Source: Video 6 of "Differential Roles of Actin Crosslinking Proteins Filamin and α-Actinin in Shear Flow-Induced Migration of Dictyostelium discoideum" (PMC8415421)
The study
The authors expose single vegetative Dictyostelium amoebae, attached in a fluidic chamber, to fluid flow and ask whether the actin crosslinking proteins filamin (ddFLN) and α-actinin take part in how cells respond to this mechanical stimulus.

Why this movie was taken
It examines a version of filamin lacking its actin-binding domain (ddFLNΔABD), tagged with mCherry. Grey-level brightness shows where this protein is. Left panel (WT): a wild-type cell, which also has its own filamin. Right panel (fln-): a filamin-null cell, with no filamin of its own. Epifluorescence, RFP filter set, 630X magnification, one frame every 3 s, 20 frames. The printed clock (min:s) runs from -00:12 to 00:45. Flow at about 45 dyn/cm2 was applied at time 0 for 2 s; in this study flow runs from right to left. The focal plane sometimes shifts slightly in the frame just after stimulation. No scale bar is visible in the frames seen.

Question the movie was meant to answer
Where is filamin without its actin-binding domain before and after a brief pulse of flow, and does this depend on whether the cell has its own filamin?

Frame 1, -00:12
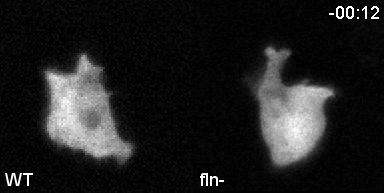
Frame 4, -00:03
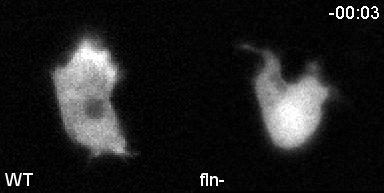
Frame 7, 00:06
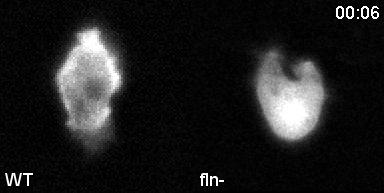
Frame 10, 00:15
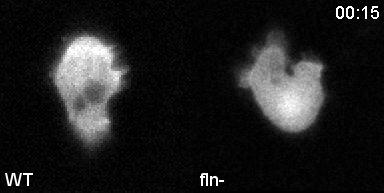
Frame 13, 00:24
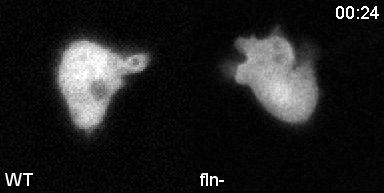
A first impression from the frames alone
Filamin that cannot grip actin forms a transient cortical rim after flow, only in the cell with native filamin. Seen: at 3 s ddFLNΔABD is still diffuse outside the front. At 6-9 s it lines both flanks while the interior dims, and by 15-18 s the rim has largely gone. The filamin-null cell shows no comparable rim at any time. Inference: native filamin carries the truncated partner by pairing through the rod, so the actin-binding domain is needed in only one chain of the dimer. The null cell may instead assemble less cortical actin, and its thickness could hide a weak rim. This is one cell of each type.

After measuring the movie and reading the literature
Headless filamin goes to edge beside native filamin
Filamin that cannot bind actin briefly lined the edge of the one wild-type amoeba filmed after a flow pulse and not the one filamin-lacking amoeba, a result the source paper already plots from 42 and 30 cells and attributes, without a direct test, to pairing with native filamin.

Filamin pairs through the end of its rod and binds actin at its other end. The movie asks whether filamin stripped of the actin-binding domain still goes to the cell edge when an amoeba is jolted by flow. The deciding tests of mechanism, a version that cannot pair and an actin marker in the null cells, are not in the paper and cannot be run from these files. What follows confirms a location, not a cause.

The rim is there in 1 of 1 wild-type cell. On the flanks the share of outline brighter than the interior by over 15% jumps from 0.02 at 3 s to 0.59 at 6 s, stays at 0.39 at 12 s and falls to 0.18 at 18 s; before flow it never exceeded 0.23. The core dims and recovers in step. Taken over the whole cell the case is weaker: a broad bright front gave similar ratios before flow, and the later peak exceeds them at only two of four mask thresholds. Blur lowers the ratio instead of raising it, though it cannot mimic every focus change.

In 1 of 1 filamin-null cell the flank share is zero from 6 to 33 s. It is not zero in every frame: 0.19 at -12 s, 0.17 in the blurred 3 s frame and 0.15 at 42 s. Its core also dims slowly as it spreads, and its domed shape makes it a weak negative alone.

Full-length filamin in one other wild-type cell peaks at 9 s over the whole outline, but its flanks rise only modestly and are brighter later. The better match is the paper's mean of 45 cells.

The source paper already contains all of this. Figure 5A and 5B use these same two cells and plot 42 wild-type and 30 null cells: a peak near 1.19 at 9 s in the first, only a slow drift in the second. Figure 5C shows a null cell with strong Ras activation at its edge and no truncated filamin there. The text proposes dimerisation with endogenous filamin, and the Discussion says 'presumably'. Dependence on native filamin is therefore well supported by the paper's counts; pairing as the reason is a reasonable inference. Earlier work found full-length filamin and its isolated actin-binding domain at the cortex, even in cells without endogenous filamin, which fits.

Conclusion: observation confirmed for these two cells, explanation plausible and already the authors' own, nothing new.

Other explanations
(1) Focus or shape change alone makes the WT rim, about 5%. For: the WT rear leaves focus at 6 s and the authors admit a shift at 3 s. Against: blurring frame 5 lowers rim/core from 0.88 to 0.73, and the mean of 42 cells peaks alike. Blur does not model a shift to a plane nearer the substrate or cell thinning, so this is not a full test; the sharpness measure is no help, as WT values before flow (0.099) match those after (0.098-0.101).
(2) The domed fln- cell hides a rim, about 5%. For: centre-high profile. Against: Fig. 5B mean of 30 cells and the elongated cell of Fig. 5C.
(3) Less flow-induced cortical actin in fln- cells rather than loss of a carrier, about 10%. For: the paper says their overall signalling response is reduced. Against: no ΔABD recruitment in a cell with plain Ras activation (1 cell shown). Actin was not imaged.
(4) A rod-binding partner other than filamin, itself placed by native filamin, about 5%. Untested.

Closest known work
PMC8415421 (source, opened): same cells, same observation, same explanation; nothing is left as new. PMC2275727 (opened, selected passages): GFP-filamin and its isolated actin-binding domain locate to the cortex and new protrusions, including in cells lacking endogenous filamin and alpha-actinin; it differs in that the passages read contain no ΔABD filamin and no flow. PMC3919814 and PMC2211301: search openings only, not opened.

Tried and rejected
Whole-cell rim/core as the main measure: dropped as decisive, because its post-flow peak exceeds the pre-flow level only at two of four mask thresholds; replaced by the flank-only measure. Fine-scale sharpness as a focus test: dropped, uninformative. Blur as the source of the rim: opposite sign. Bleaching: WT total 850 at 0 s, 824 at 6 s, 841 at 18 s, so no loss large enough. Clipping: present, and would understate the rim. A rim in the fln- cell at 6-33 s: none by the flank measure that finds the WT rim.

